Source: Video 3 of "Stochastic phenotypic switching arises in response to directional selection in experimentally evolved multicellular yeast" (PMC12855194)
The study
The authors work with Saccharomyces cerevisiae strains that became multicellular under selection for fast settling in liquid. They sort particles by size into large multicellular clusters and small clusters of one to a few cells, and study how the two classes relate within a single genotype.

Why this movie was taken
It follows individual clusters of the evolved strain C1W8.1 (derived from diploid Y55, carrying a loss-of-function mutation in ACE2, a gene regulating mother-daughter cell separation) after transfer from a 24 h culture into fresh YPD medium in a clamped flow cell. Transmitted light, 10x objective, single panel, no fluorescent marker; colour tints report nothing. The printed clock, read as h:min:s, runs from 00:00:00 to 23:33:36. The time-lapse used 3, 5 or 15 min intervals; which one applies here is not stated. No scale bar. The black hand-drawn box at lower left, seen in the last frame but not the first, is the authors' annotation marking the region of a small cluster they follow.

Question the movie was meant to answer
How do large and small clusters each behave over about a day in fresh medium, and does the small cluster in the boxed region divide, and when?

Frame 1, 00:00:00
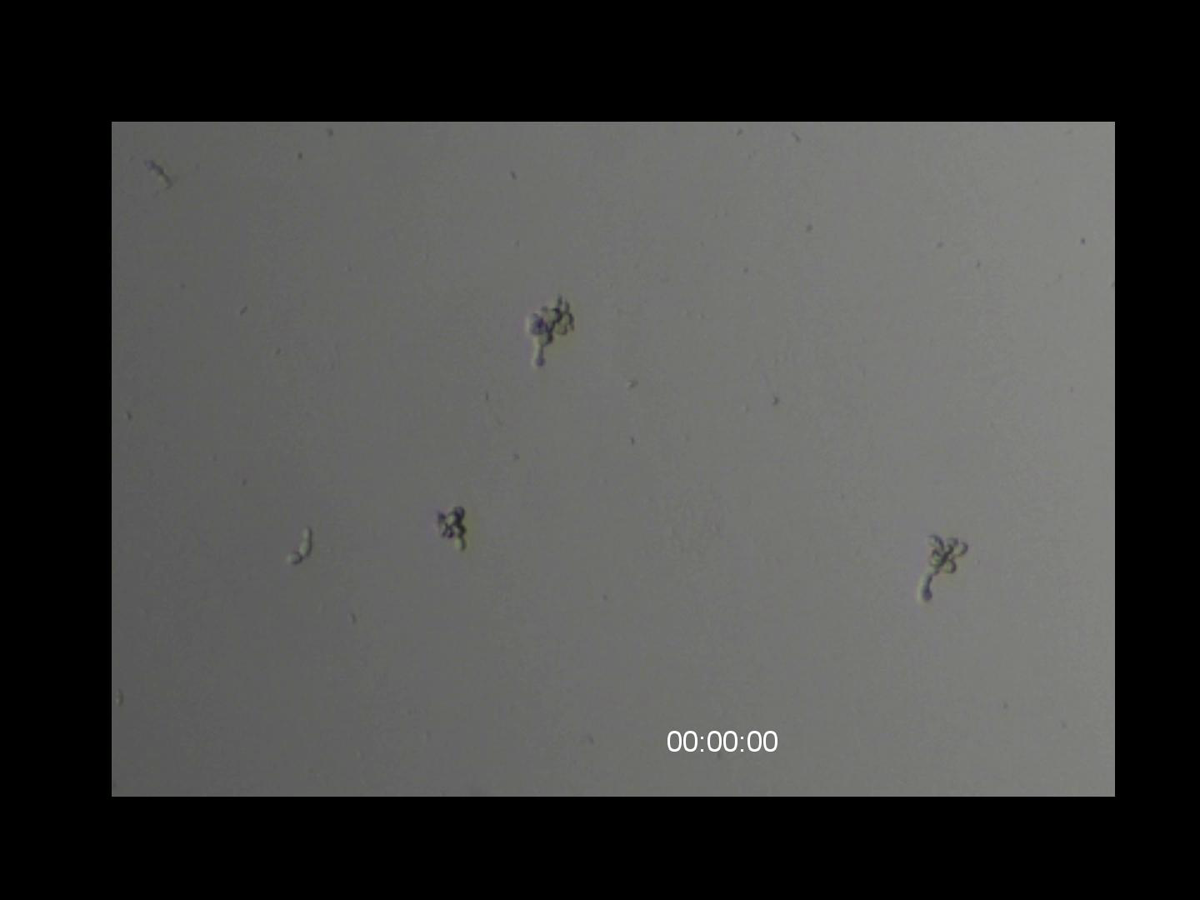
Budding yeast multiplies by growing a daughter from the mother's surface and then digesting the septum between them. Ace2 normally switches on the daughter's septum-degrading enzymes, including the chitinase Cts1. C1W8.1 lacks Ace2 function, so cells can complete division yet stay joined at the bud neck, and each cluster is a branching family tree. In related ace2 "snowflake" yeast, clusters grow by budding until crowding strains and breaks a junction, releasing a smaller piece.

Here three larger clusters each show roughly ten or so resolvable cells packed around a core, two of them with a stalk-like extension ending in a cell, as expected if elongated cells stay attached end to end. To the left of the nearest cluster lies a small bent chain of about three cells, and another small, less distinct group sits in the far upper corner.

After 24 h in culture the cells have probably used up their glucose and largely stopped cycling; fresh YPD should prompt them to resume budding after a lag. A single frame cannot show who is growing, and attached cells need not be active buds. The small chain could be a viable propagule, a slow-to-wake quiescent fragment, or dead or aged cells. The test is whether, and when, each class adds new cells.

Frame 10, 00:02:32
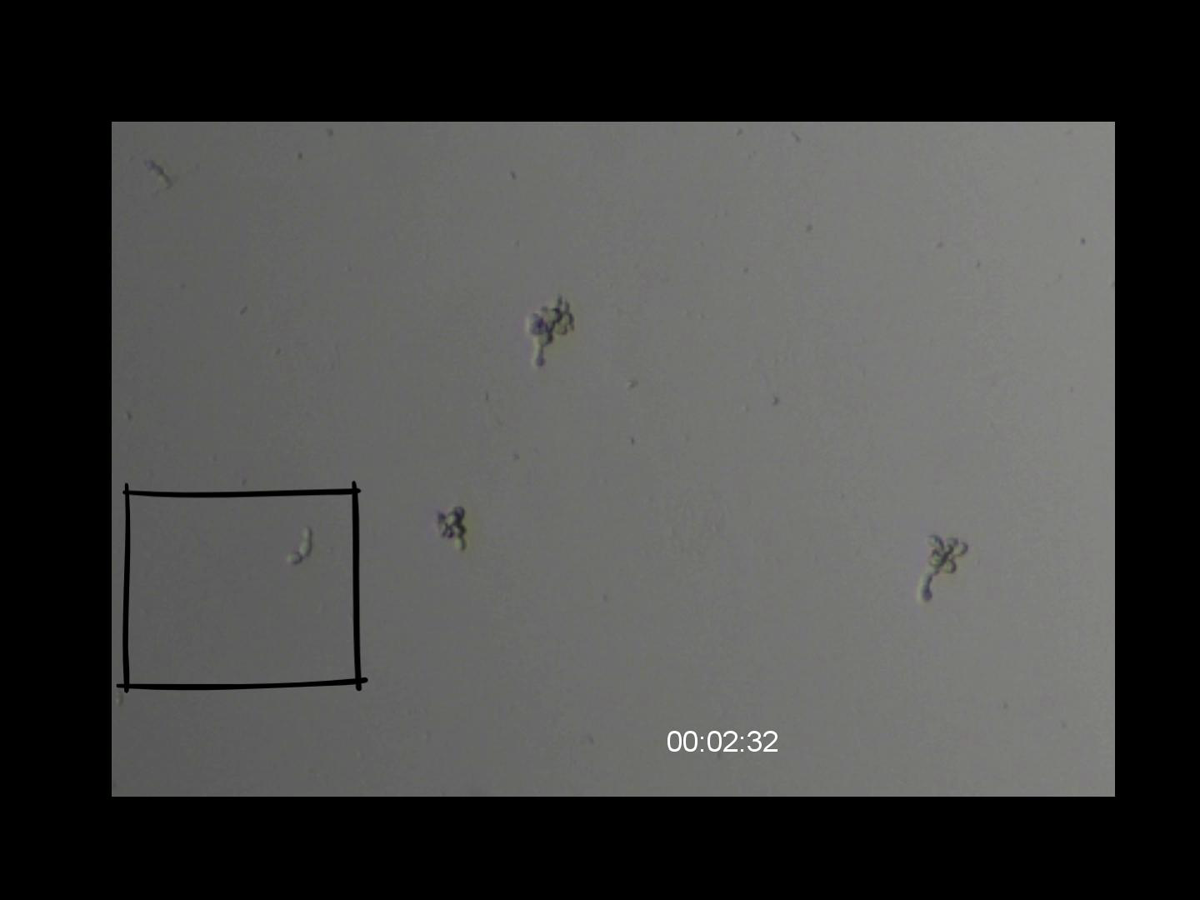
No cell or cluster changes here, and this pair of frames could not have shown a change. The three larger clusters, their stalks and the bent three-cell chain match down to the finest grain, so this is most likely the same capture shown twice. That fits sampling about every five minutes, and the interval gives no evidence for or against growth.

The earliest response would be invisible anyway. In other work, starved yeast given glucose activates Ras/PKA signalling within minutes and, with TORC1, restarts ribosome production before cells pass Start and bud. These cells are probably beginning that switch, but an unchanged outline cannot separate a cell in lag from a quiescent or dead one.

The authors' box now encloses the three-cell chain, together with empty ground beyond it. The chain's lowest cell already carries a paler, smaller body at its free end, which may be an attached daughter. This frame is the baseline for counting new cells and for seeing whether the chain holds together.

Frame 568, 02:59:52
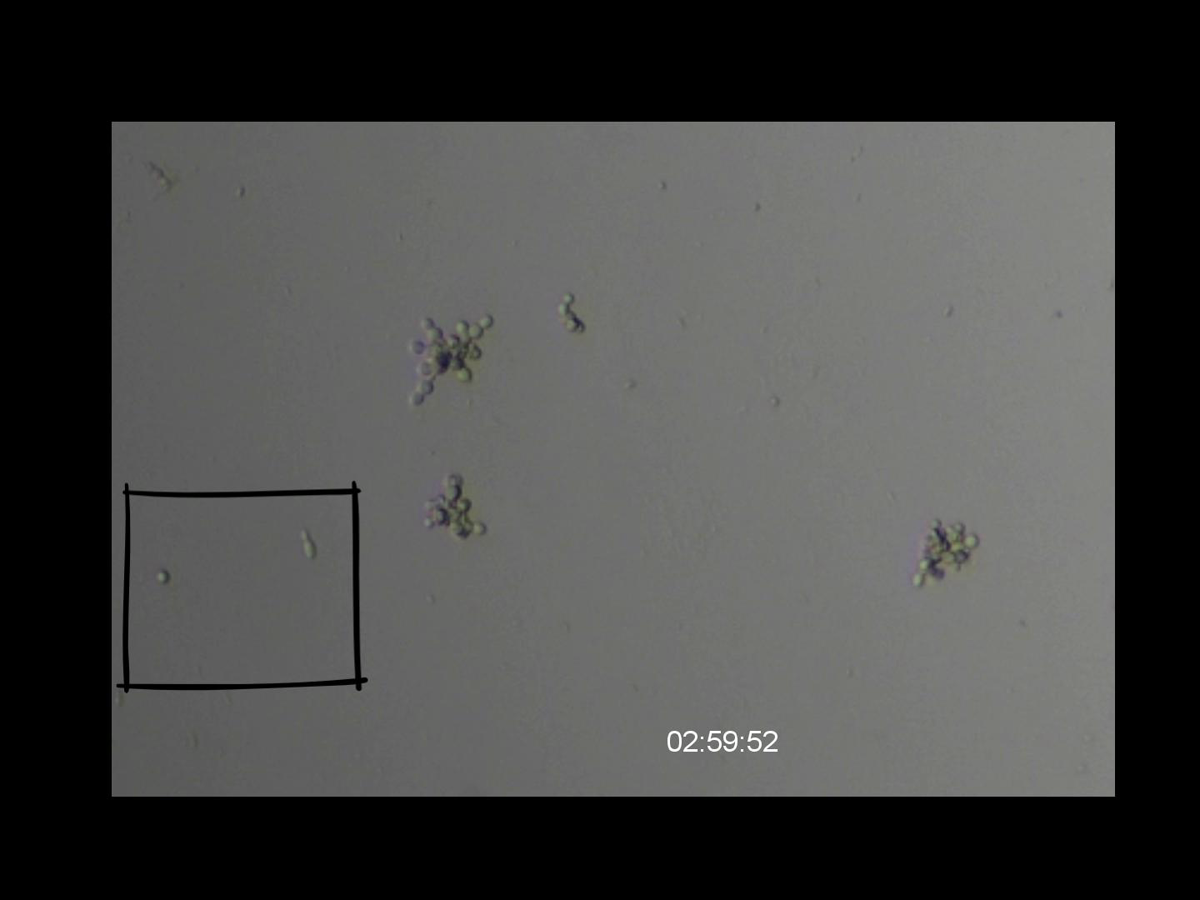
The larger clusters have left lag and are budding. Their outlines enlarge within the first half hour, small new cells stand out at branch tips by about 1.5 h, and by three hours the nearer cluster's outline has doubled while the upper one has perhaps twenty resolvable cells. Renewed glucose signalling has probably carried many cells through Start, while loss of Ace2 keeps daughters attached.

At 3:00 the upper cluster fragments. It jumps aside as a whole and leaves a bent chain of about four cells exactly where its inner arm had been, so a mother-daughter junction most likely broke under growth strain, flow or both.

The boxed cluster also breaks up and divides. By 0:23 its end cell, with the smaller body, is gone, and a matching pair lies deeper in the box, most likely the same piece. Its small member appears to enlarge for an hour and is lost by 1:26, leaving one round cell. The rest of the chain loses its upper cell by 1:00. The remaining oval cell then probably buds: from about 1:13 a narrow tip grows out and lengthens it by nearly 40% by 1:50, then stops. Gradual growth and a neck favour budding over tilting.

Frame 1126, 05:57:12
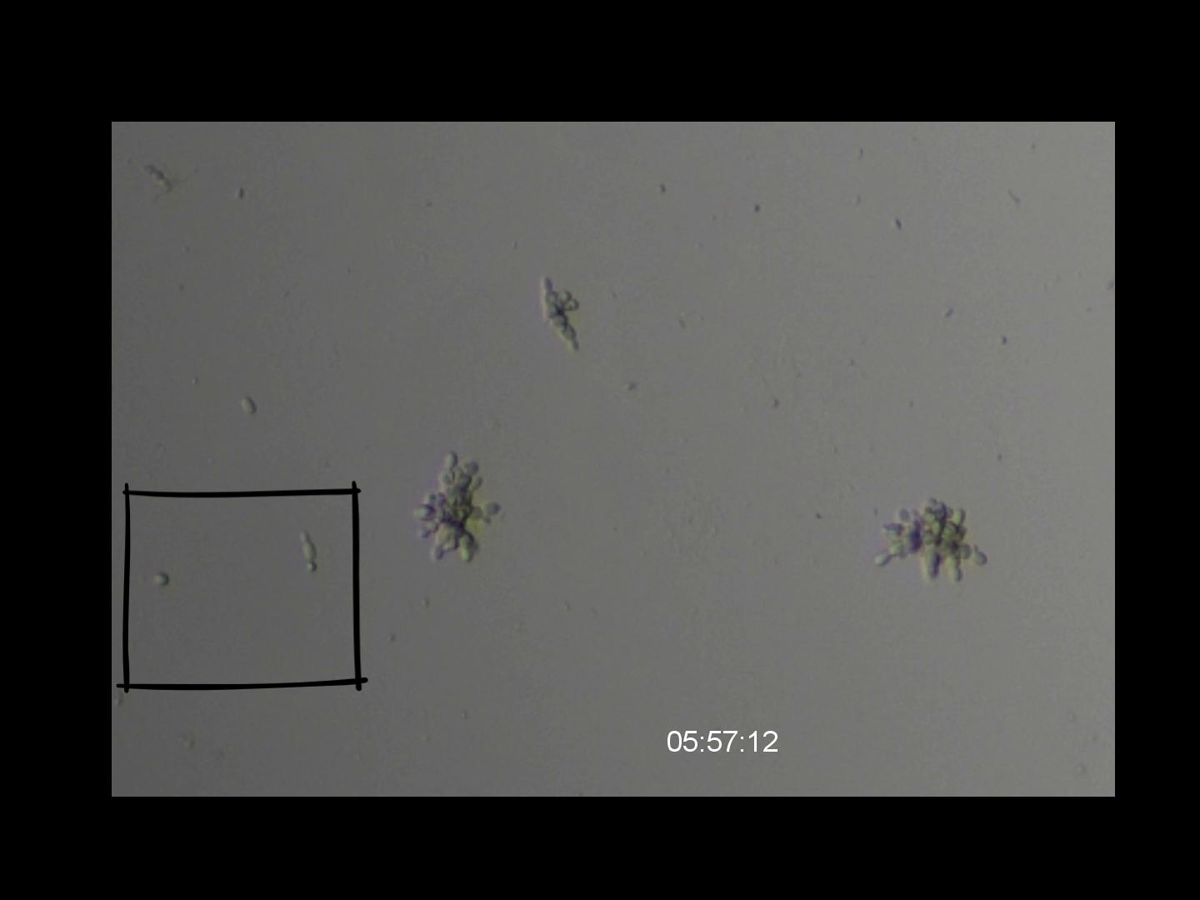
The two remaining large clusters keep proliferating: from three to six hours their outlines roughly double, and each becomes a dense core with radiating arms of elongated cells. New cells add mostly at the visible edge, where tips have room to bud, and without Ace2 the daughters stay joined. The upper cluster, having lost its branch, drifts past the nearer one in steps, rests above the box until about 3:17 and leaves the field by 3:25, carried by flow with its arms intact.

The broken-off chain stays behind and grows, slowly until about 4:00, then branching to perhaps ten cells, nearly tripling its outline. A small fragment of a growing cluster can therefore rebuild the branching form, probably because its cells were already cycling when it came off.

The boxed objects behave differently. The mother cell keeps its small daughter, but together they gain no length and form no second bud, although neighbours in the same medium go through about two rounds of growth. The round cell also stays undivided. At 5:57 a small round body sits against the mother's lower end; it was absent five minutes before and is already well formed, so it is most likely a drifting cell rather than a bud.

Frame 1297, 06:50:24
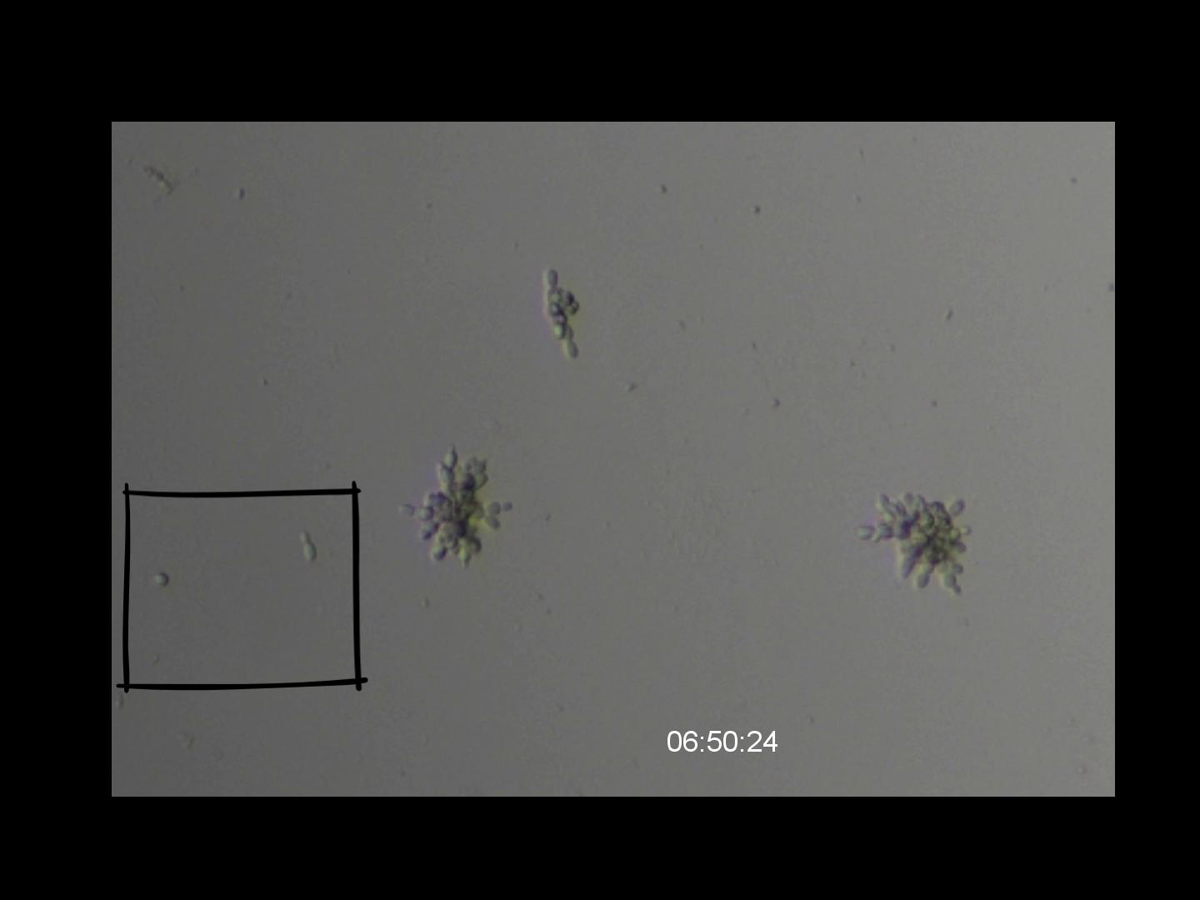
The two large clusters keep budding at their margins. In the nearer one, small new cells now cap the side arms and the top branch, and stay attached as expected without Ace2. Under an hour allows roughly one round of budding at most, so modest gains at many tips suggest that many outer cells are cycling, probably out of step.

The far cluster extends its tips gradually until about 6:37, then by 6:43 has turned clockwise as a unit by about an eighth of a turn, its lower-left arm swinging to the left. That sudden new outline is rotation, probably from flow or from growth unbalancing its footing. It loses no obvious branch, so its mother-daughter junctions withstood the movement. The branched chain lengthens slightly.

In the box, the round body beside the mother is gone by 6:02, after one capture, as expected of a loosely stuck drifter. The mother keeps her small daughter with no further bud, and the round cell remains undivided. Nearly five hours without new growth, after an early round of budding and beside growing neighbours, points to arrest rather than ordinary lag. Quiescence, senescence and slow dying all remain possible.

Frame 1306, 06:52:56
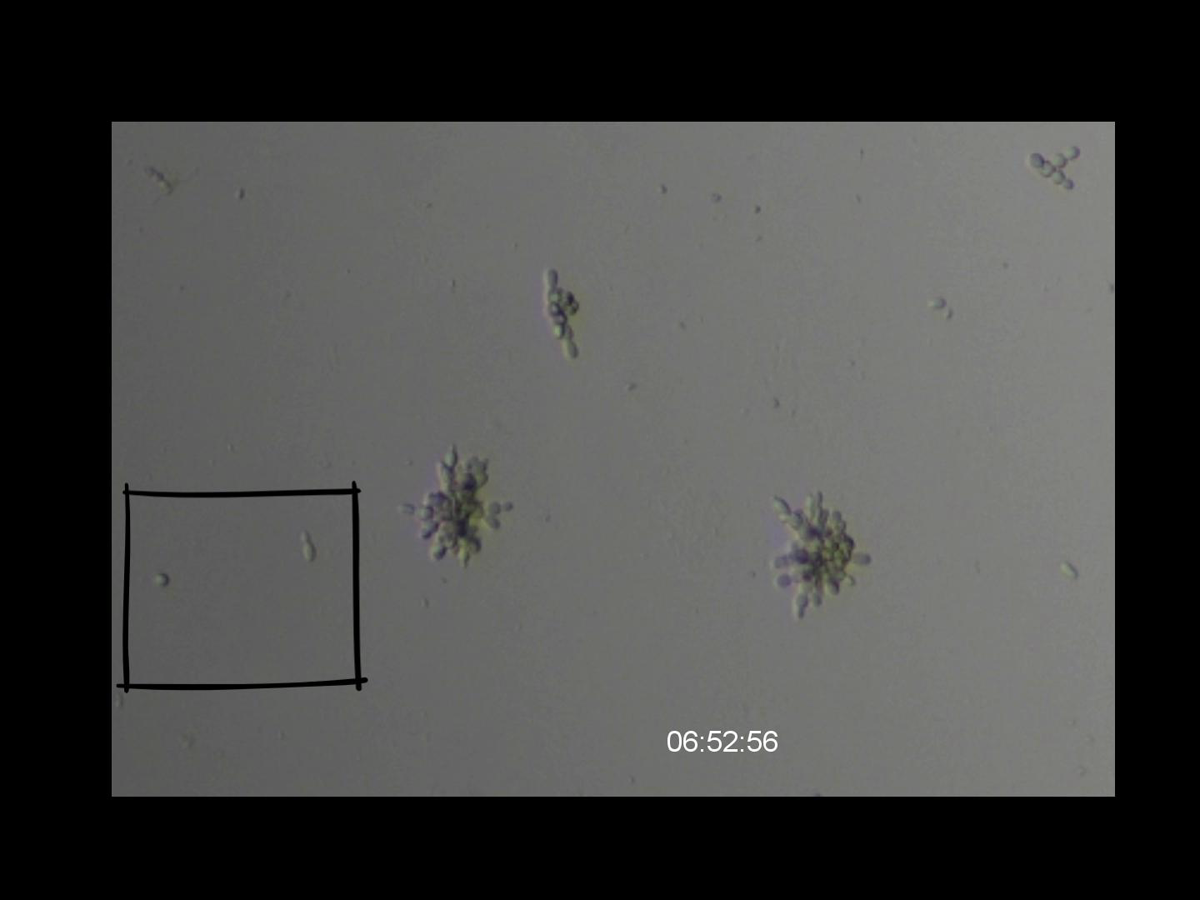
Flow probably moved this population around; the cells had no time to grow. In the roughly five minutes between captures a budding cycle barely advances, yet the far cluster slides toward its neighbour and turns clockwise by roughly an eighth of a turn. Its long arm, single projecting cell and bud-tipped branch all seem to turn together, so its undigested mother-daughter junctions held under the drag.

An open, branched group of about six cells, a pair and a single elongated cell also appear where there were none. They could not have grown that fast, and the far cluster shows no matching loss, so they most likely washed in from elsewhere, though a small hidden fragment could have come from it. The wash-in fits the flow that carried the upper cluster away earlier, and means newly seen small clusters cannot be counted as offspring of the resident ones.

The nearer cluster, the branched chain and both boxed objects stay put, probably held by adhesion to the surface. The boxed cells show no further division.

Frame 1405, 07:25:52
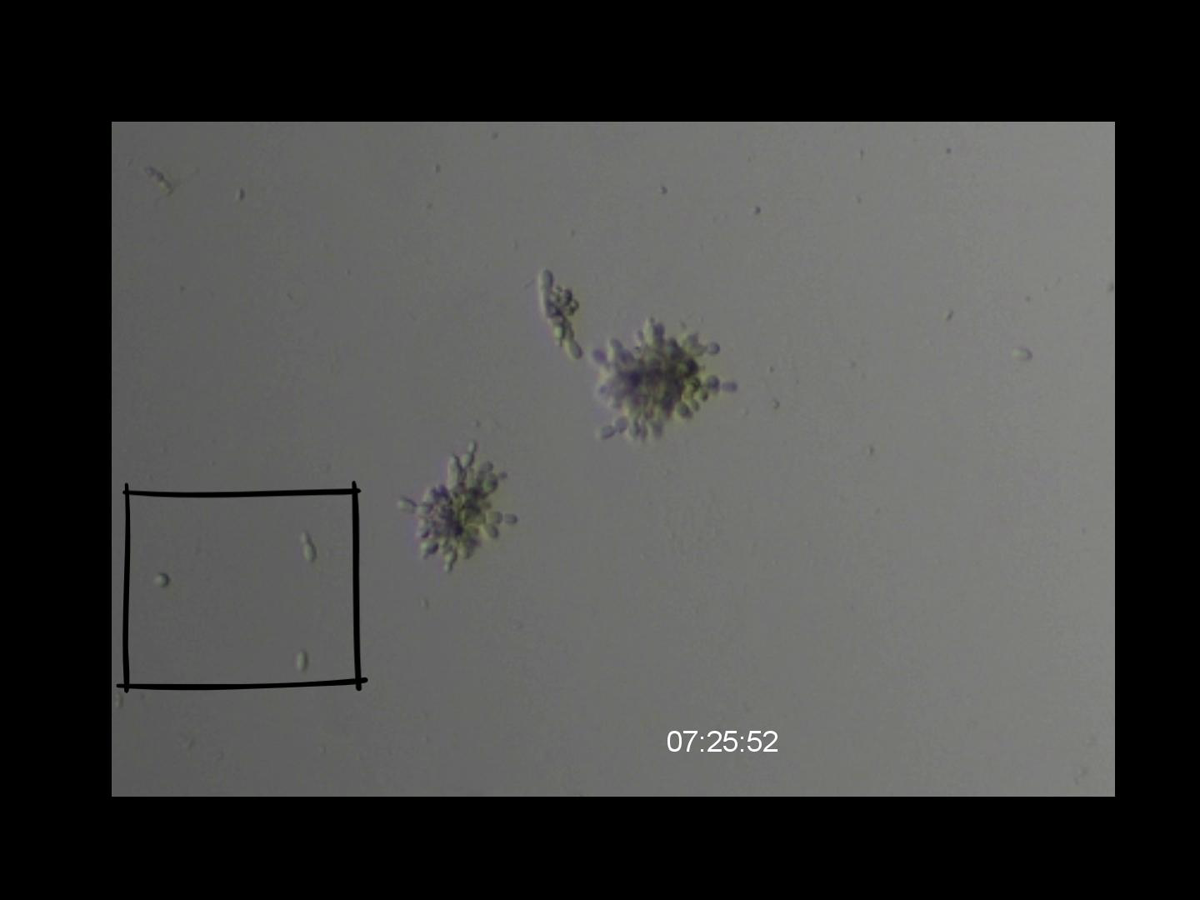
Flow is now changing which clusters are present faster than growth can. The far cluster, already sliding at 6:52, is gone by 6:58. The open six-cell group crosses the field in about ten minutes, passing the branched chain and reaching the edge beyond the box by 7:03 before leaving. Then, between 7:20 and 7:25, a cluster larger than the lost one appears beside the chain. Five minutes is too short for growth, so it was carried in, most likely from upstream. It probably grew elsewhere, and its many attached, bud-tipped arms are what loss of Ace2 predicts.

Only the anchored clusters still give a growth record. The nearer one lengthens its top branch and adds a few cells at its margin, and the branched chain gains perhaps one or two small buds, so both are still cycling.

In the box, the two-cell chain and the single cell remain undivided. A third, elongated cell arrives after 7:20, already full-sized and far from both, so it is an immigrant rather than a daughter.

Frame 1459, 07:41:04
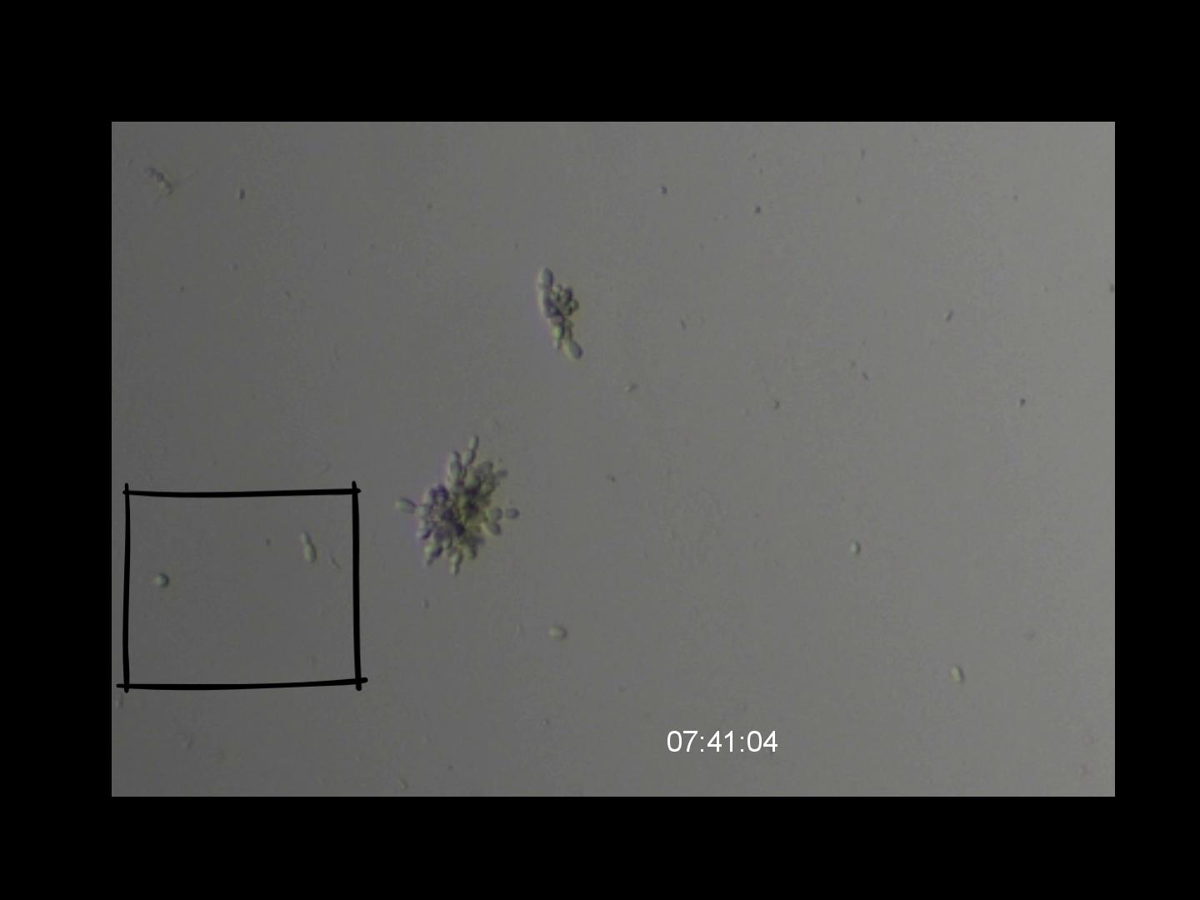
The visiting large cluster is carried through as a free body, adding nothing to the resident population. It leaves the branched chain by 7:30, lies between the nearer cluster and the box, drifts over the box's upper edge by 7:36 and is gone by 7:41. It passes very close to the nearer cluster's side arm without visibly sticking or shedding cells. That fits clusters held together by undigested mother-daughter septa rather than by flocculation, although they may have been at different heights.

The nearer cluster and branched chain stay anchored, with little measurable growth in fifteen minutes. The nearer cluster's core cells look rearranged only at 7:41, too suddenly for budding, so it probably tilted.

The boxed mother with her small daughter and the round cell remain without further division; the elongated immigrant has washed out. Drifting cells hold identical positions in successive frame pairs, as expected from roughly five-minute sampling, so real movements are slower than the printed steps suggest.

